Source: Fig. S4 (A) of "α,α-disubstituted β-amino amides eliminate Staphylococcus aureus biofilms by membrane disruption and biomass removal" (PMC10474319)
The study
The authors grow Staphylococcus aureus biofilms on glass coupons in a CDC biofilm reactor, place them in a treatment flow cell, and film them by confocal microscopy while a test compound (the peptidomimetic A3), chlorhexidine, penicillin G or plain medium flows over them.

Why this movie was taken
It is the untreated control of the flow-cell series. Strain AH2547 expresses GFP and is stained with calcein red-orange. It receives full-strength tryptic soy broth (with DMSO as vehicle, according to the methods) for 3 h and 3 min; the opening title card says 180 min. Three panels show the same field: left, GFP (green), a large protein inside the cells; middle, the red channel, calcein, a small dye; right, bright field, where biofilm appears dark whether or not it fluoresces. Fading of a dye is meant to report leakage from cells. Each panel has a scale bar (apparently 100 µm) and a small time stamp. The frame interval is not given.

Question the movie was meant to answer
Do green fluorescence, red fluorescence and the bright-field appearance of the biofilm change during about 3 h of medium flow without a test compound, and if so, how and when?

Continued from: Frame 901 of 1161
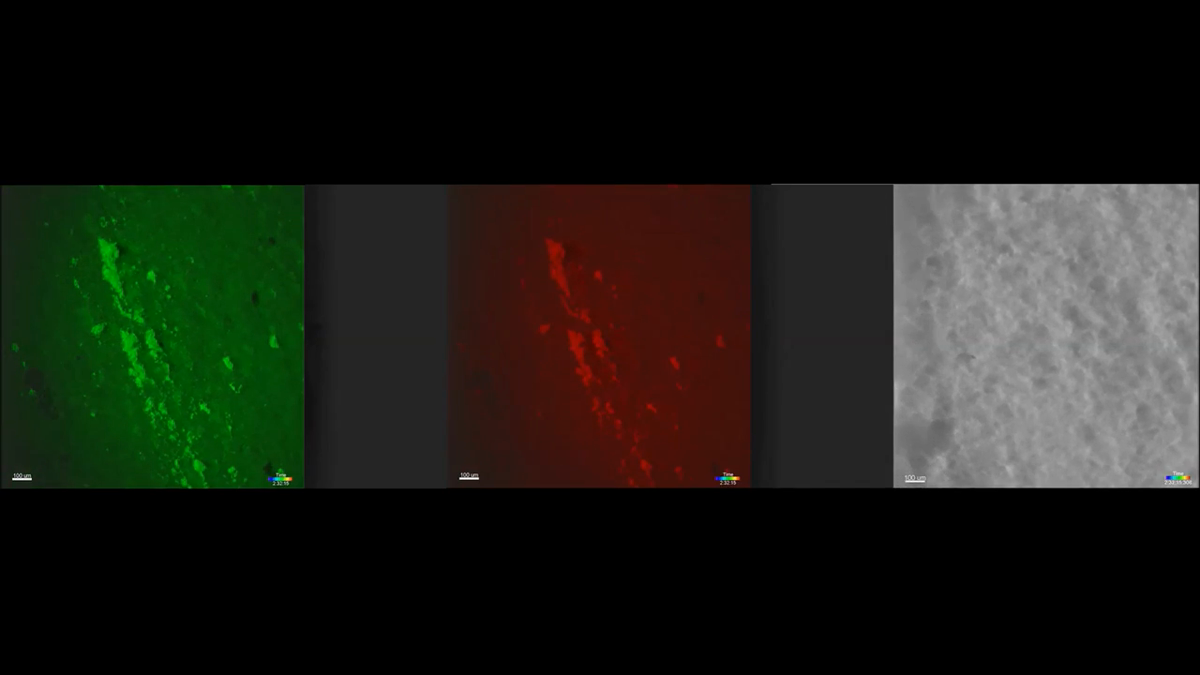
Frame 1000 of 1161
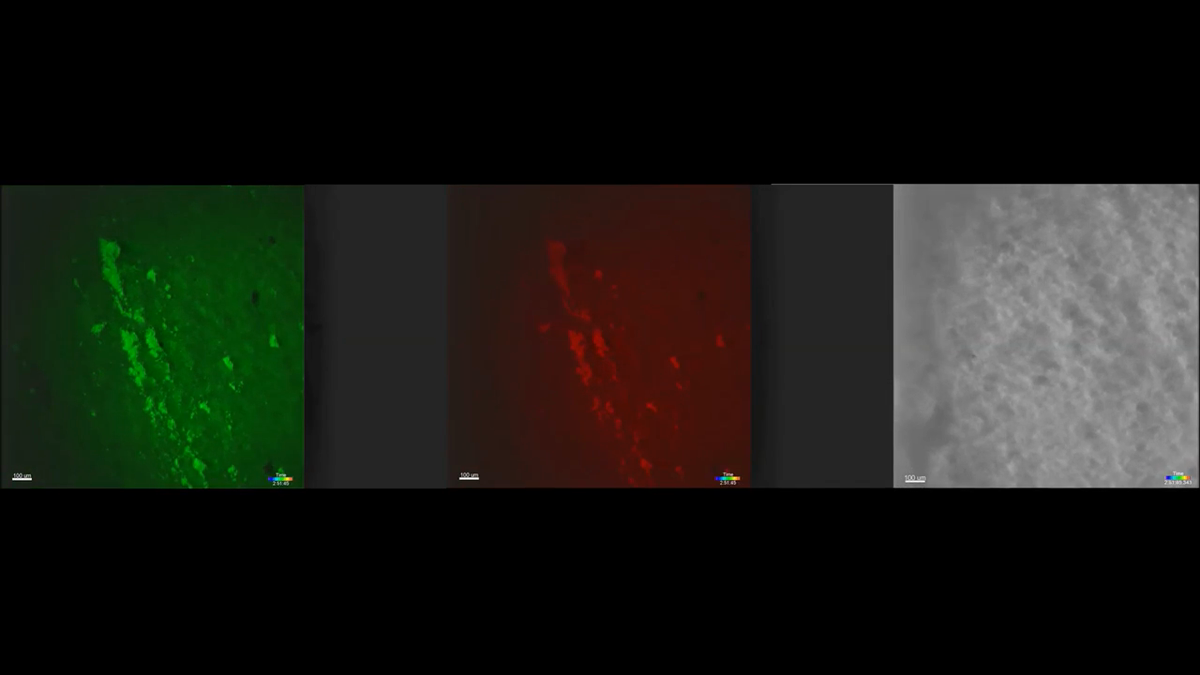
The dim margin keeps advancing over about 20 min (the clock reads about 2 h 51 min) and now covers the upper end of the main band, whose cells nevertheless stay in place. GFP and calcein there dim together and gradually, and the knob on that end keeps its shape. Tiny aggregates just beyond it fade almost from sight, yet clusters lower in the band stay bright. Most of the inward advance comes in the first 10 min; the lateral margin then nearly stops while the dimming extends across the upper side.

The margin forms a smooth curve that crosses band, sheet and lodged clumps alike, ignoring biofilm structure. Near the edge fluorescence is almost abolished, but about four fifths of the transmitted light remains, without fine texture. A failing optical path, such as lost immersion contact or defocus, fits this better than lysis or a biomass mass.

Calcein looks especially weak in the dim part of the band, but it began the interval fainter than GFP, so this is poor evidence of extra leakage.

On the far side, clusters stay attached with both markers only modestly dimmer, so the cells show no general membrane failure.

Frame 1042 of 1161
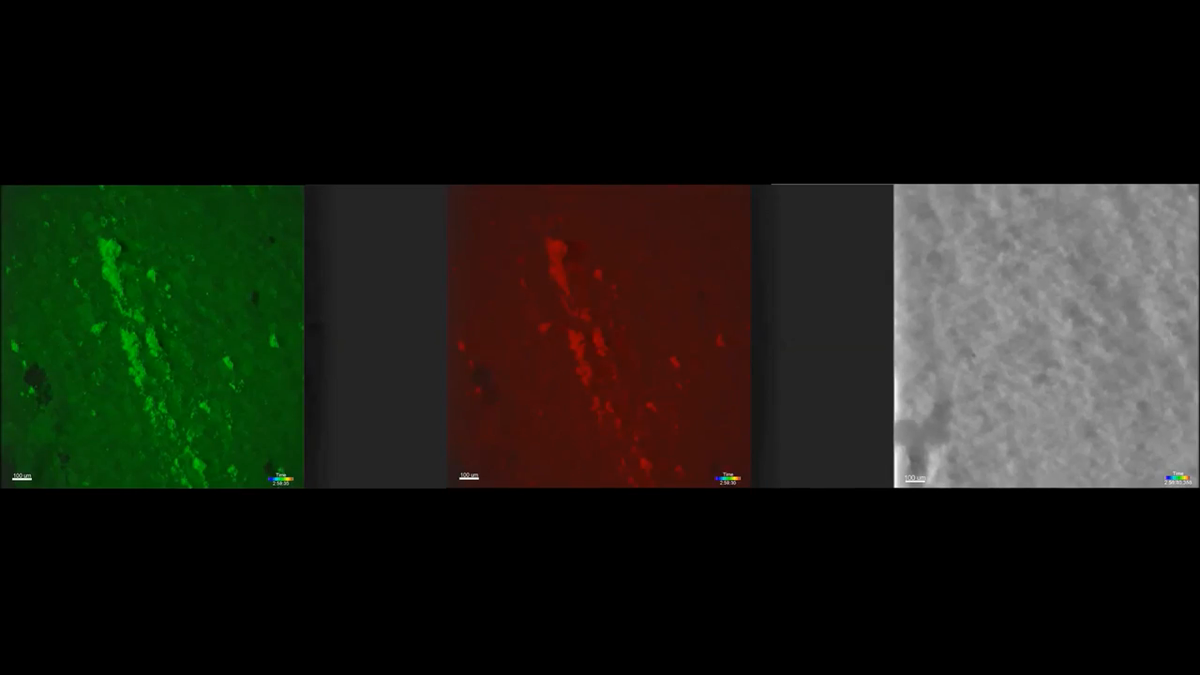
The cells along the dim margin had kept their contents: GFP and calcein both return there at about 2 h 55 min, in the same small aggregates and the same band, and stay until the recording ends at nearly 3 h. Lysed cells could not refill this way within minutes, since GFP would need synthesis and maturation, and plain medium supplies no calcein.

Recovery follows a blank of about a minute in all three channels, after which bright-field texture extends to the edge again. An optical interruption that was then cleared, such as drying immersion liquid or an air bubble, therefore fits best; an obstruction carried off by flow is an alternative.

The attached clusters and the clumps lodged at the edge hold their positions, so the biofilm did not detach. The knob on the band's upper end returns larger in both markers, supporting local growth, although the focal plane has shifted slightly. The marker-poor region keeps its rounded end but has lost much of its trailing part, which marked cells may have filled.

Transmitted light recovers at the edge but stays low over the rest of the field, so the slow field-wide darkening was separate from the interruption. It may reflect thickening biomass, or a drifting lamp. Because the optics were disturbed, small brightness differences across this gap cannot measure calcein loss, but retention of both markers argues against general membrane failure.

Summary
The biofilm works as a matrix-anchored community: matrix holds clusters of cocci to the glass against flow, while cell envelopes retain GFP and the much smaller calcein. At 0 min, both markers shared one elongated band, scattered aggregates and a thinner sheet. Within the first minutes, flow removed a loose strand and a mobile flap, uncovering marked cells. The attached clusters then kept their positions. In the sheet, displayed calcein fell steadily by about 17% at 27 min, 36% at 93 min and 45% at 2 h 17 min; GFP fell about 4%, 15% and 25%. Transmitted light fell by nearly a tenth over the whole field. No step, front or emptying cluster accompanied this, and clusters kept their contrast above the sheet. From roughly 1 h 45 min the band's upper end bulged from a wedge into a knob, and GFP-bearing clumps snagged at one edge gradually enlarged and merged. From about 2 h 17 min a smooth margin of dimming swept inward from that edge and abolished fluorescence while most transmitted light still passed. After a blank of about a minute, both markers returned at about 2 h 55 min in the same clusters. The cells had therefore kept their contents, and this dimming was most likely optical.

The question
Yes, all three signals change without a test compound, but without visible general lysis or detachment. Calcein declines gradually and substantially, more in the sheet than in the clusters; GFP declines later and less; bright field darkens slowly and its texture shifts (frames 121, 259, 417, 597, 829). Loose material is lost early and rearranged later (frames 121–139, 657–829). The regional fading of frames 829–1011 reversed at frame 1019, so it was not bulk leakage or lysis. Bleaching, washout, export, dilution, slow leakage and illumination drift were not separated, and display brightness may not be proportional to dye.

The other movies of the series set the scale. With A3 both markers fade almost completely and with penicillin G the biofilm leaves the field. With chlorhexidine, however, the relative calcein loss by about 2 h 10 min resembles this control (both near 40%), while GFP falls about twice as far. Calcein fading alone is thus weak evidence of membrane injury here; this assumes comparable display settings.

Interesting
First, growth appears local. The band's upper end covered almost a fifth more area by 2 h 17 min, and more after the optical recovery, while most other large clusters changed by only a few percent. Local division or swelling is likely; movement into focus is an alternative. Calibrated z-stacks and a DNA-synthesis label would separate these.

Second, the snagged clumps nearly doubled their dark area between about 27 min and 2 h 17 min without leaving, and the main one carried GFP. Growth, accretion of passing fragments or compaction by flow could each do this. Confidence in the enlargement is good, in the cause low. Upstream filtering of the medium, matrix stains, and DNase or protease treatment would test which matters.

Third, a rounded region poor in both markers persisted near this material and survived the optical recovery, while its trailing part shrank. It could be thin biofilm, out-of-focus biomass, or cells with little GFP and esterase activity. I am sure the rounded end lasts, but unsure what it is. Z-stacks with a total-DNA stain, a membrane-impermeant dye and a matrix stain would distinguish these.

